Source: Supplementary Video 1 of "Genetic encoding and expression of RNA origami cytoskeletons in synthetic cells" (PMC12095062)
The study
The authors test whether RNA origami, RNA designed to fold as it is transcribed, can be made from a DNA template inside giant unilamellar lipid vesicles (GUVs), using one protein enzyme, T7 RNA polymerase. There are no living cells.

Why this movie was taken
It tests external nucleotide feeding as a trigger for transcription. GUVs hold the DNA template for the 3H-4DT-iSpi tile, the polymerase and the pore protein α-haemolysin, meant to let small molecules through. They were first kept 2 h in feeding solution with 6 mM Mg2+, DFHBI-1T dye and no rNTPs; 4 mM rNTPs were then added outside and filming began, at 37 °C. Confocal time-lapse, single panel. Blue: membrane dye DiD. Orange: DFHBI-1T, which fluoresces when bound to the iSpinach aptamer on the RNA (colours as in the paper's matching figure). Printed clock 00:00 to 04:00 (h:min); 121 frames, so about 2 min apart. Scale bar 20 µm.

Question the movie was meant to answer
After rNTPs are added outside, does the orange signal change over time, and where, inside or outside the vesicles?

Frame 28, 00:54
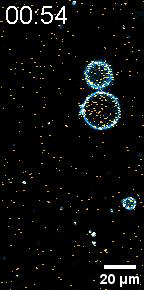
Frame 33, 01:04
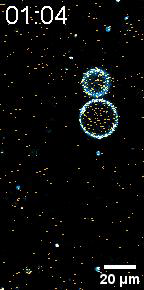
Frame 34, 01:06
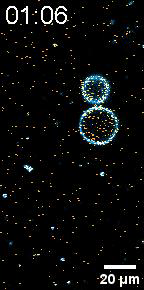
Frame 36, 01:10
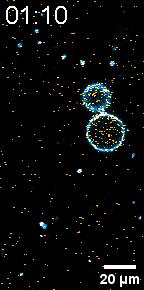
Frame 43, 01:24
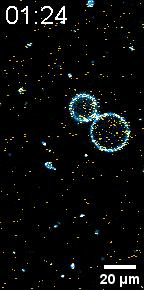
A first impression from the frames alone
Folded-aptamer signal rises slowly inside one vesicle for hours, stays confined and does not plateau. Frames: DFHBI-1T specks cover about 6% of the lumen early, a rise is detectable from about 00:44, and cover is about 20% from 03:38 with the highest frame at 04:00, while the outside stays near 1%. Knowledge: T7 polymerase copies a short template in seconds to minutes, and closed reactions usually level off. Inference: the vesicle may behave as a fed reactor limited by rNTP entry through few pores, or by little active template or polymerase, and not as a batch reaction. Speck cover is a thresholded measure, so the true curve could be straight, delayed or accelerating.

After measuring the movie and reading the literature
RNA glow climbs steadily inside one fed vesicle
In one of three vesicles followed in this movie, the glow of newly made folded RNA climbs strongly for four hours without levelling off and stays inside; the authors already plot such rises, and their own reaction without any membrane also keeps rising for four hours.

Vesicles carrying a DNA template, T7 polymerase and pores were given nucleotides from outside, and the question was whether folded RNA then appears inside. One test must be named first: no movie has vesicles without pores, a pore titration or a nucleotide wash-out, so what sets the pace cannot be decided here.

What is seen is clear for one vesicle. In the large vesicle, orange cover rises from 6.0% in the first 20 minutes to 20% in the last 20, with the highest frame at 04:00. Mean intensity gives the same curve. The signal is even across the lumen and the outside stays near 1%. A straight line fits as well as any alternative; saturation with a time constant of 4 h or less is rejected, also after background subtraction and with other lumen sizes. Slower saturation, slight acceleration or a short lag cannot be told apart. Of the other two vesicles, one rises about a third as fast and the touching one does not rise.

Focus is the obvious artefact: all three vesicles seem to grow and their outlines sharpen. But the large outline is stable after 90 minutes while its orange nearly doubles, and the touching vesicle sharpens without brightening.

The reader inferred that a rise lasting hours suggests nucleotides trickling in through few pores, or scarce enzyme or template. The authors' membrane-free reactions also climb for 4 to 6 hours without a plateau (Fig. 2e; Fig. S4), so no pore limit is needed. Vesicles without nucleotides stay dark at 4 h (Fig. S8). The authors' estimate implies about a fifth of the nucleotides would be used in 4 hours. Scarce enzyme or template is favoured, but inferred.

One difference from bulk remains. The bulk curve bends, by eye with a time constant near 2 h. This vesicle does not, and 6 of 10 vesicles in Video 4 clearly do not; the other four barely discriminate. Against this, one of two long-tracked vesicles in Video 3, with the same pores, clearly bends, and that RNA bends in bulk too (Fig. S2). The shape may therefore depend on the RNA, and I give the 'exchange keeps the rate constant' reading 12%.

The paper already reports the rise: Fig. 2h for this experiment and Fig. 5b for another RNA. Fig. 2h averages six vesicles, looks nearly flat after 2 h and omits the last hour, so this vesicle's steady climb is not visible in it. Its jump at 30 minutes coincides with the first error bars, probably because more vesicles join. That is a caution about the figure, not a discovery.

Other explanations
1. Fed reactor: outside reservoir and waste exit hold the rate constant where bulk slows (about 18%). For: this vesicle (AIC gain 27-37 at cores 0.7-0.8, 13-16 at 0.5) and 6 of 10 Video 4 vesicles clearly reject the bulk-like bend. Against: the other 4 of 10 barely do; 1 Video 3 vesicle with the same pores prefers the bend by 28; that RNA, S2T, also bends in bulk (Fig. S2), so shape may depend on the RNA; Video 4 is a different RNA from the bulk curve; Fig. 2h's mean flattens; no pore-free vesicles.
2. rNTP entry through few pores limits the rate (about 8%). For: 1 of 3 vesicles dark under the same outside solution. Against: bulk is as slow with no membrane; no lag resolved; uneven template or enzyme explains the spread equally well. Untested.
3. Focus drift or display artefact (about 2%). For: radii grow and rings sharpen in 3 of 3. Against: large ring's width constant after 90 min while orange nearly doubles; the small vesicle sharpens but does not brighten; outside nearly flat.
4. Dye entering slowly (<2%). Against: 2 h pre-incubation with dye; no-rNTP GUVs at baseline at 4 h (Fig. S8a).

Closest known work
PMC12095062 (source, opened): nearest; same rise plotted as averages. Left as new: only the single-vesicle straight shape and the differing neighbours, both n=1 movie for this RNA.
PMC7839564 (opened, passages): T7-made dBroccoli RNA inside giant peptide vesicles, hours-long radius and fluorescence traces, broad vesicle variation expected; no pores, fusion-triggered.
PMC7948468 (opened, passages): bulk T7 with Broccoli; a long plasmid template at low concentration increased steadily over time, while ssDNA-hybrid template reactions plateaued; no vesicles.
PMC13500459 (opened, passages): single-molecule T7 transcription in GUVs, cites earlier real-time mRNA tracking in GUVs; different readout.
PMC539773 (alpha-haemolysin-fed vesicle bioreactor) could not be opened: a lead from memory only.

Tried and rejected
As causes of the rise: focus drift, threshold choice, ROI size, outside background drift, membrane spill-over, duplicate frames. Delayed start: not resolved. Saturation with tau of 4 h or less: rejected for this vesicle; slower saturation is not. Acceleration: 1.0-1.8 s.e. only, not claimed. Swelling: not separable from focus drift. Rate limit by pores: not testable; Video 2 uses an ionophore but its vesicle changes apparent size and focus, so it cannot be the control.

